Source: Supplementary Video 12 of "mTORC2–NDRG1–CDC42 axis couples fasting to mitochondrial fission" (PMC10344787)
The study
The authors ask how fasting and lipid availability, acting through the kinase complex mTORC2 and its target protein NDRG1, relate to mitochondrial shape, dynamics and respiration. They use mouse liver and cultured cells.

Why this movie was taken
It is the control for a comparison with cells depleted of the small GTPase CDC42. It shows a live NIH3T3 mouse fibroblast given scrambled control siRNA (label 'siCon') and expressing wild-type NDRG1 fused to mCherry (red). Mitochondria are stained with MitoTracker Green (green) for 30 min in serum-free medium before imaging. Single panel, single confocal plane, 63x objective. The methods give one frame per 27 s for two-channel imaging, over 10 min; the file has 16 frames and no printed clock, so its exact time span is unsure. No scale bar is visible in the frames seen. A thin white box drawn in the last frame marks a region of interest.

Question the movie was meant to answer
How do the NDRG1 signal and the mitochondria behave relative to each other over time in a control cell, and do mitochondria near NDRG1 change in shape, number or position?

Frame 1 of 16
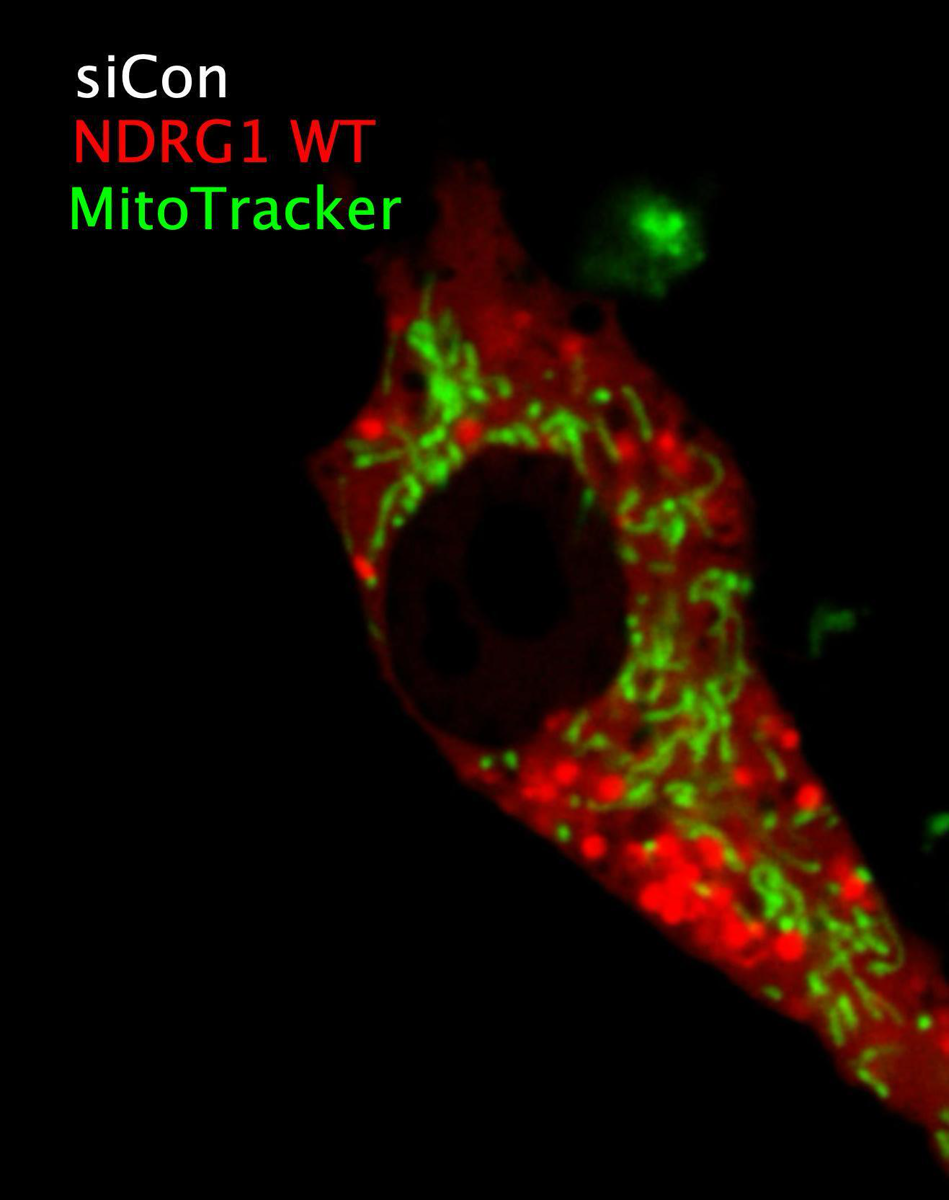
This fibroblast's mitochondria are a population that normally balances fusion against division while motors carry them along microtubules. Division generally relies on DRP1, often at sites marked by ER, actin or lysosomes. NDRG1 lies downstream of mTORC2, whose effector SGK1 phosphorylates it, and other work links NDRG1 to endosomal trafficking. The movie asks whether NDRG1-bearing structures meet mitochondria and whether those mitochondria then divide, reshape or move. With CDC42, a regulator of actin and membrane traffic, still present, this cell sets the baseline.

At the start, NDRG1-mCherry occupies two pools: a diffuse cytoplasmic one, largely excluded from the nucleus, and bright round bodies, crowded on one side of the cell where it narrows into its long extension. These bodies are probably endosomes or lysosomes, though no organelle marker confirms that; overexpressed protein, or acid-resistant mCherry building up in lysosomes, could also contribute.

The mitochondria are mixed, with short rods, dots, longer curved tubules and a few loops packed around the nucleus and into the extension, so the network is neither fully fused nor fully fragmented. Several lie against NDRG1 bodies, but most of the two populations remain separate. A single plane shows proximity, not contact, and only later frames can show whether these meetings have consequences.

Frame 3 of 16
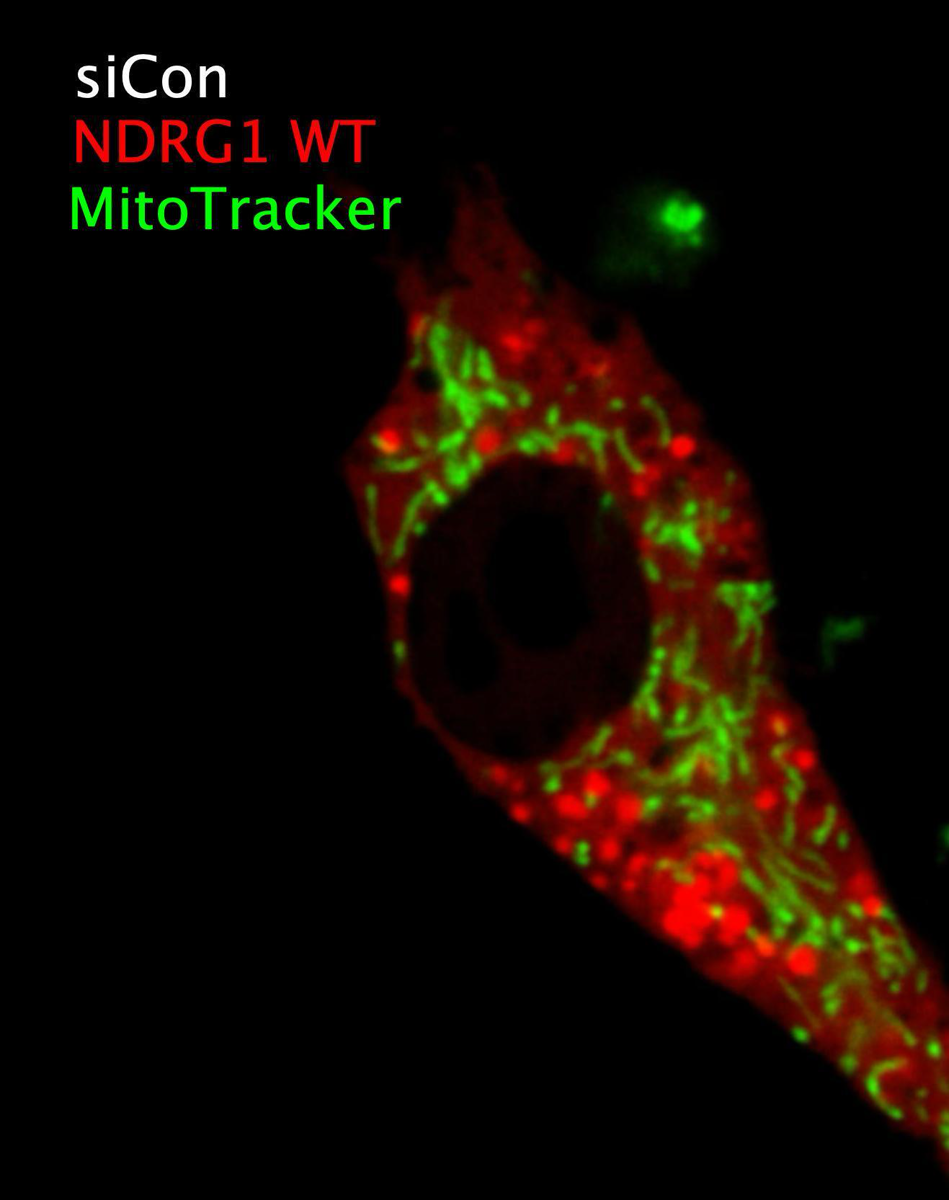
Over these two intervals, roughly a minute at the stated rate, both organelle populations keep moving, probably through motor transport and cytoplasmic crowding. The NDRG1 bodies stay round and remain concentrated at the base of the extension, but the pack rearranges so that more of them appear as separate spheres. That suggests discrete, mobile vesicles rather than a fixed aggregate.

In the extension, some looped mitochondria give way to straighter tubules lying along the cell's long axis, as expected if microtubules guide them. A long curved tubule beside the nucleus is lost; it may have divided, but it could equally have left the focal plane. Dots lined up along the nuclear edge, some already present at the start, cannot be called fresh fission products.

MitoTracker now overlaps a few NDRG1 bodies, including one at the cell's corner and one near the opposite margin. These are possible encounters, but no division at an NDRG1 body can be traced yet. The cell also shifts bodily, only partly through field drift, so shared displacement is not evidence of organelle transport.

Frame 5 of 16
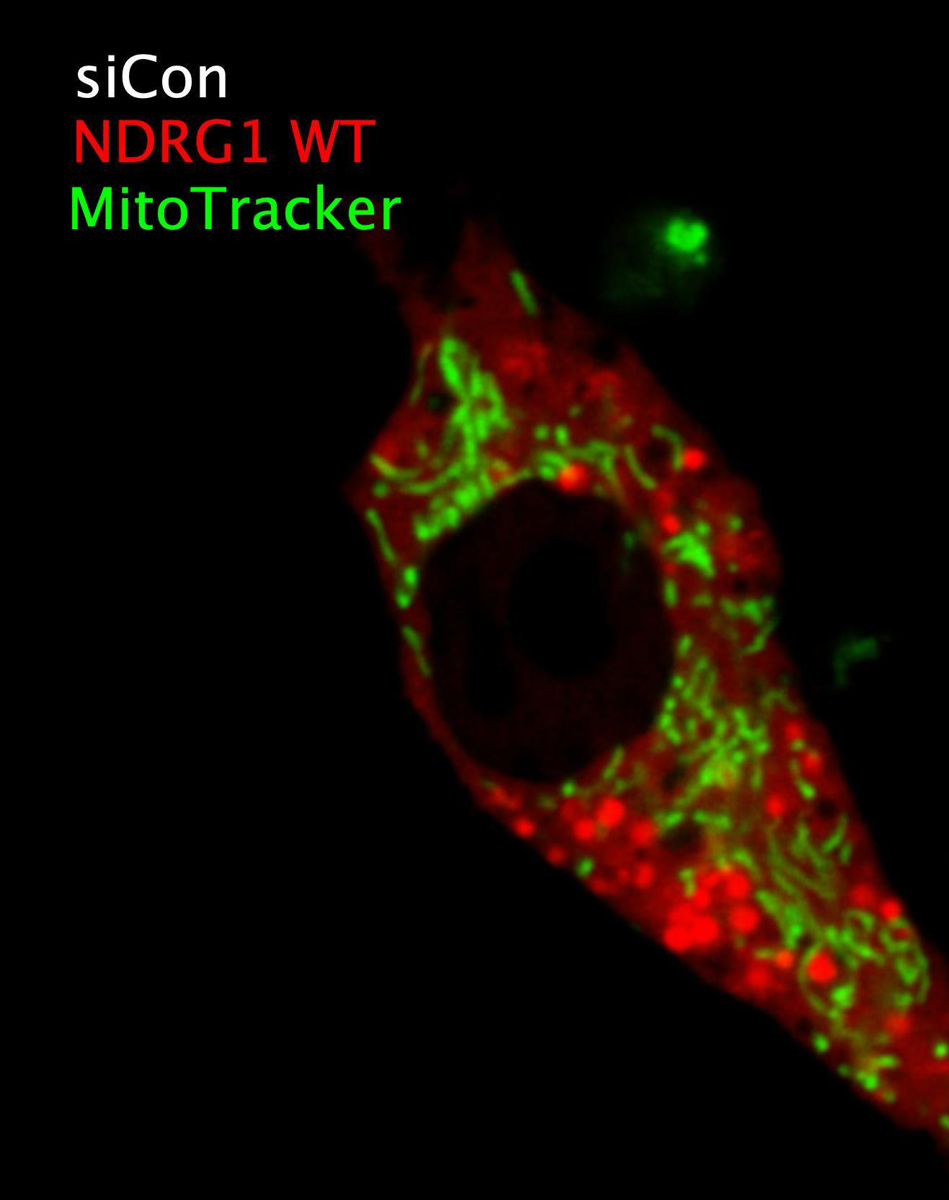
Mitochondria and NDRG1 bodies keep changing partners, with no lasting attachment clear yet. In the extension, a thin mitochondrion now curves around a bright NDRG1 body, an arrangement not evident two frames ago; it may be wrapping or being bent by the body, though one plane cannot show contact. At the nuclear edge facing the broad end, an NDRG1 body that was faint two frames ago brightens by about a third and overlaps MitoTracker at the edge of a mitochondrial cluster. It probably rises into the plane, since NDRG1 is unlikely to load that fast.

Other bodies disappear: the one at the cell's corner, its mitochondrion still there, and the one in the narrow strip beside the nucleus. Loss from the focal plane is likelier than release of NDRG1.

The mitochondrial tubule entering that strip now appears as separate short pieces. An NDRG1 body lay near its end earlier but was gone before the gap opened, so this is possible fission without evidence that NDRG1 marked the site.

The tip of the broad end's protrusion draws back faster than the cell shifts, so the edge there is retracting. A rod appears in it and lengthens in view, probably by transport or tilting into focus rather than growth.

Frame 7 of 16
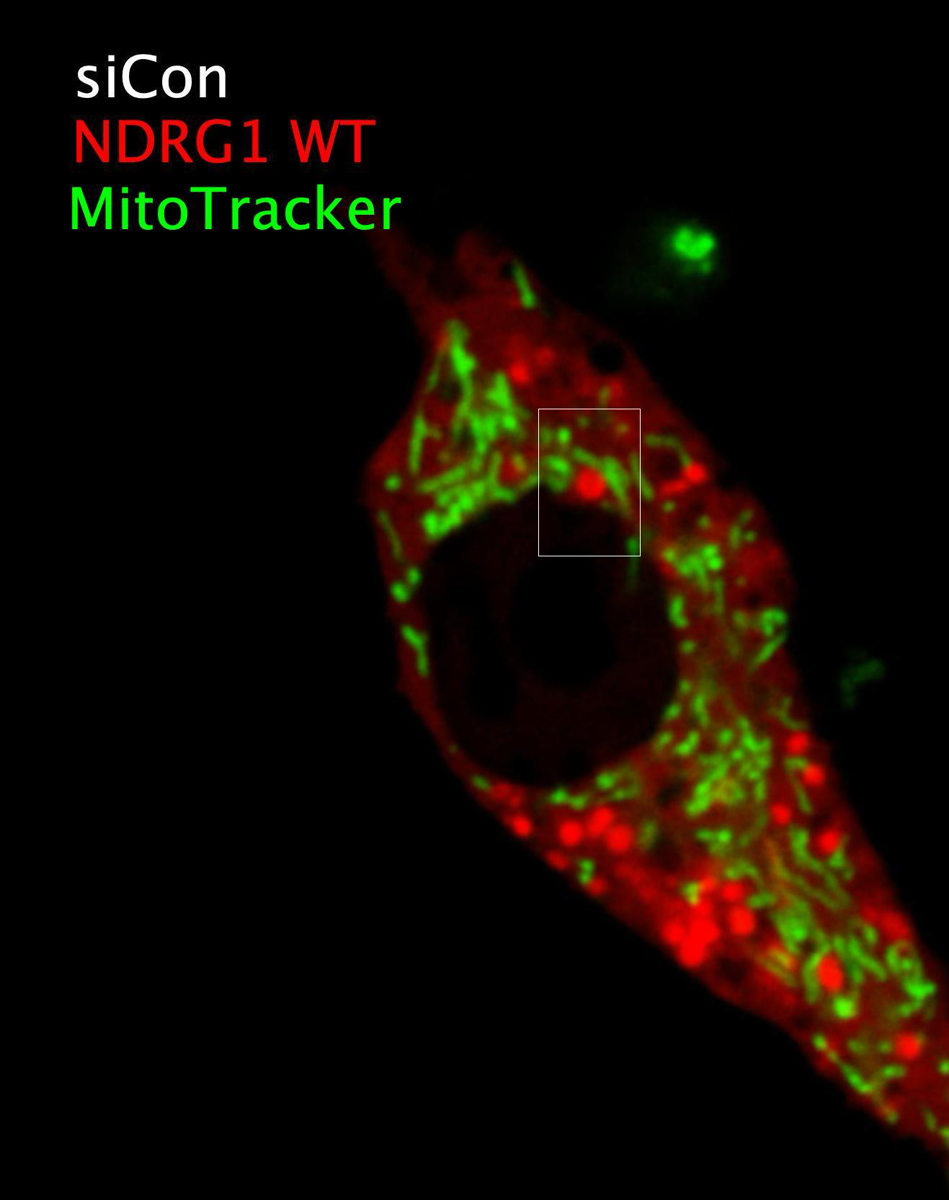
The NDRG1 body at the nuclear edge facing the broad end moves off the mitochondrial cluster it overlapped and settles against slender mitochondria on its other side. It travels nearly its own diameter along the nuclear edge, while the nucleus and the cluster do not make that move, so the body, not just the mitochondria, changes place. Its mixed signal resolves into a distinct sphere. A mitochondrial tubule still bridges the cluster and the slender group over the body's side away from the nucleus, so mitochondria line it on three sides. The authors' box now marks this site; no split is seen, and whether the bridge is one mitochondrion cannot be told.

In the extension, mitochondria now line more of the bright body's rim than at frame 5, with the curved piece still along one side and rods along the other. The body also becomes oval between them, as a pliable vesicle might if squeezed. Continued association fits better than a passing contact.

Near the opposite margin, NDRG1 forms a short streak joined to a sphere, perhaps vesicles meeting or a tubular endosome. Elsewhere, mitochondria in the broad end spread into straighter rods without an NDRG1 body at each, so NDRG1 bodies are not needed for every rearrangement.

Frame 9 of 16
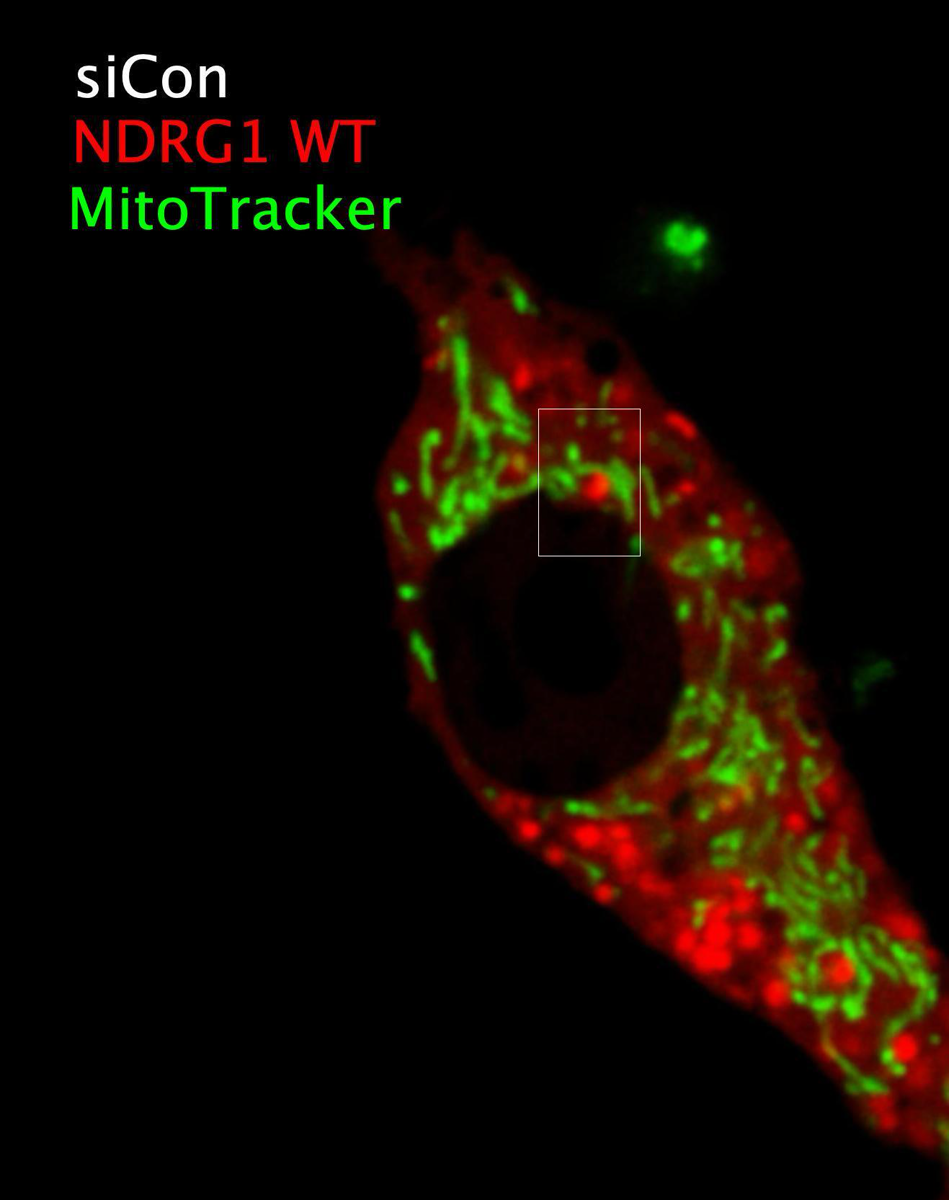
Mitochondria gather more tightly around the bright NDRG1 body in the extension: tubules that lay beside it now form a nearly complete ring of rods and curved segments. The body stays put and rounds up again after being oval, so the encirclement builds on a lasting association. Crowding, shared cytoskeletal tracks or tethering could each produce it, and the ring's segments cannot be traced to division of one parent.

At the boxed site, the NDRG1 body keeps its place and its mitochondrial neighbours. The bridging tubule still arches over its side away from the nucleus, now closer, with slight signal overlap again. The two sides remain joined by continuous MitoTracker signal, so nothing has divided there yet.

Near the opposite margin, the joined streak and sphere give way to two separate NDRG1 bodies, one elongated against the cell edge. They may have parted without fusing, but the elongated body lies far enough away that it could instead be another that came into focus. Several bodies along the extension's outer edge fade, probably leaving focus. Short mitochondria on the nucleus's side toward the NDRG1-rich pack line up into longer rods, by possible fusion or by entering the plane.

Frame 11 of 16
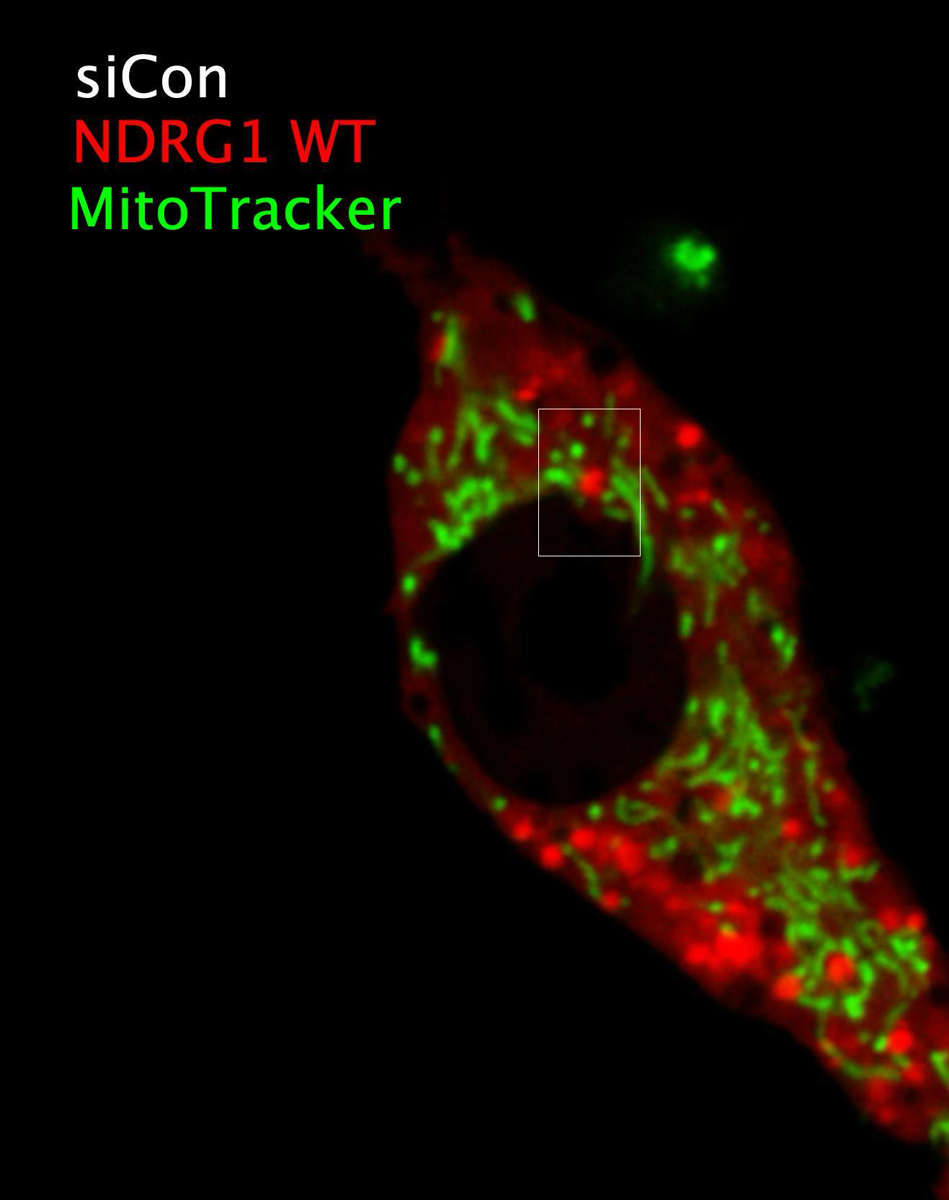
The boxed site now gives the best candidate so far for mitochondrial division beside an NDRG1 body. The mitochondrial bridge arching over the body first overlaps it strongly, giving a mixed signal, then disappears, leaving a bright cluster on one side, rods on the other and the NDRG1 sphere in the gap. The bridge had been continuous for several frames, and both sides stay bright as it vanishes, so a general loss of focus does not explain the gap. DRP1-driven constriction at the contact could; so could the bridging piece alone sliding out of plane, or two touching mitochondria parting. In other cells, lysosomes lay at 43 of 73 observed division sites [PMC8429648], so a vesicle here would not be unusual, but these bodies are not shown to be lysosomes. The rods on the far side now run on into a faint tubule along the nuclear edge, which suggests tilting into focus too.

In the broad end, a long tubule's middle fades to a faint link, leaving a short piece toward the protrusion with an NDRG1 streak alongside. The gap lies on the nuclear side of that streak, and mitochondria across the broad end dim at the same time, so loss of focus there is as likely as a break.

The extension's body keeps its mitochondrial ring, now in looser pieces, favouring sustained association. Near the opposite margin, the elongated NDRG1 body rounds up, as a pliable endosome might.

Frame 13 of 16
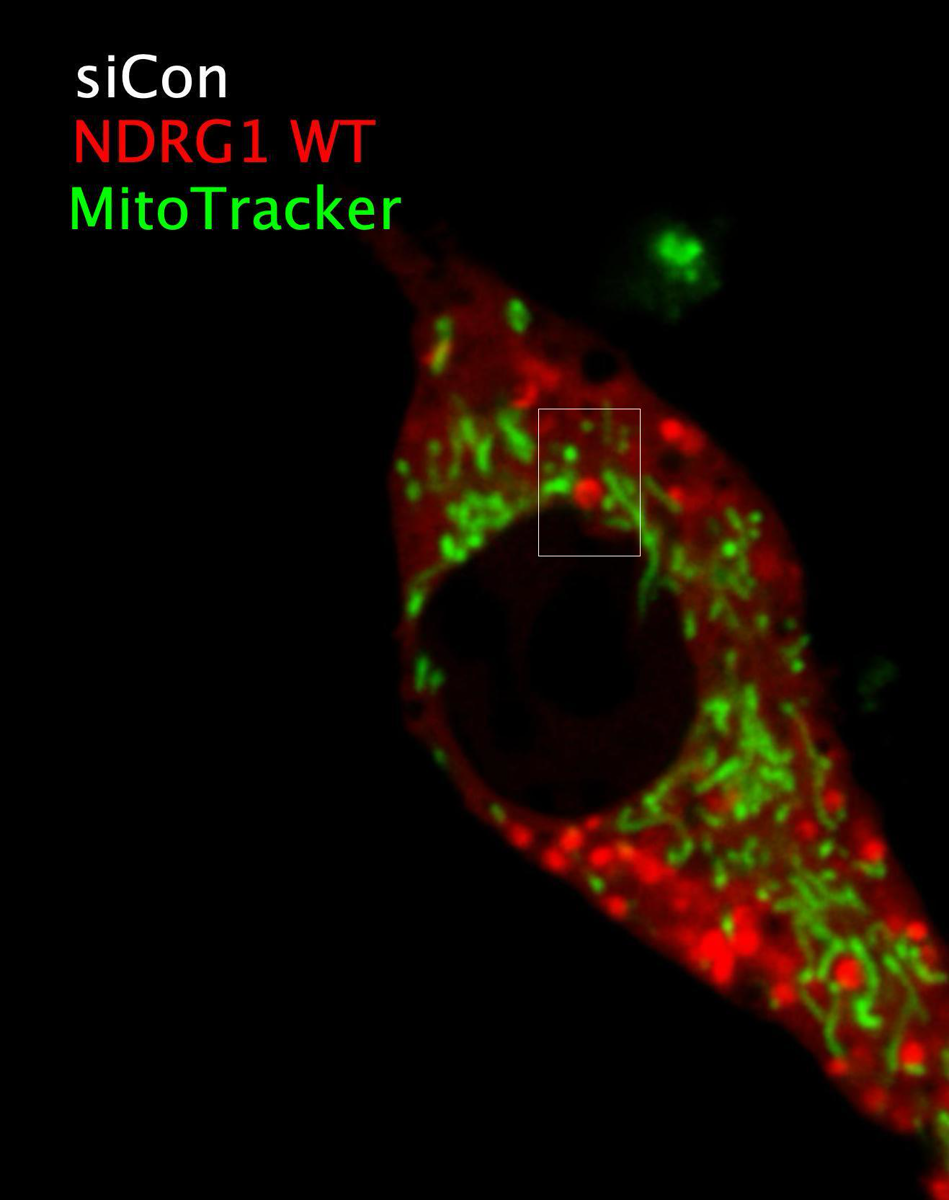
The division candidate at the boxed site holds: the mitochondrial cluster and the rods stay apart on either side of the NDRG1 body throughout this interval, with no detectable bridge. A brief flicker out of focus would probably have closed the gap by now, so real separation becomes somewhat likelier, though a lasting shift in depth or sliding apart would look the same. The NDRG1 body stays bright and slightly rounder, and has not left with either group.

In the extension, the looser pieces around the other body become longer, curved tubules, one arcing closely around it. Sustained association with NDRG1 therefore does not necessarily fragment mitochondria; fusion or tubules coming into plane could explain the lengthening. On the nucleus's side toward the NDRG1-rich pack, a small loop likewise gives way to a longer wavy tubule, by unfolding or joining a neighbour.

Toward the protrusion, the NDRG1 streak now overlaps the short mitochondrial piece it previously lay beside, without breaking it. The faint link from that piece to the rest of the broad end's mitochondria is gone. Overlap alone thus seems insufficient for division over this interval. Mitochondria across the broad end keep dimming while those in the extension do not, probably because that end is leaving the focal plane.

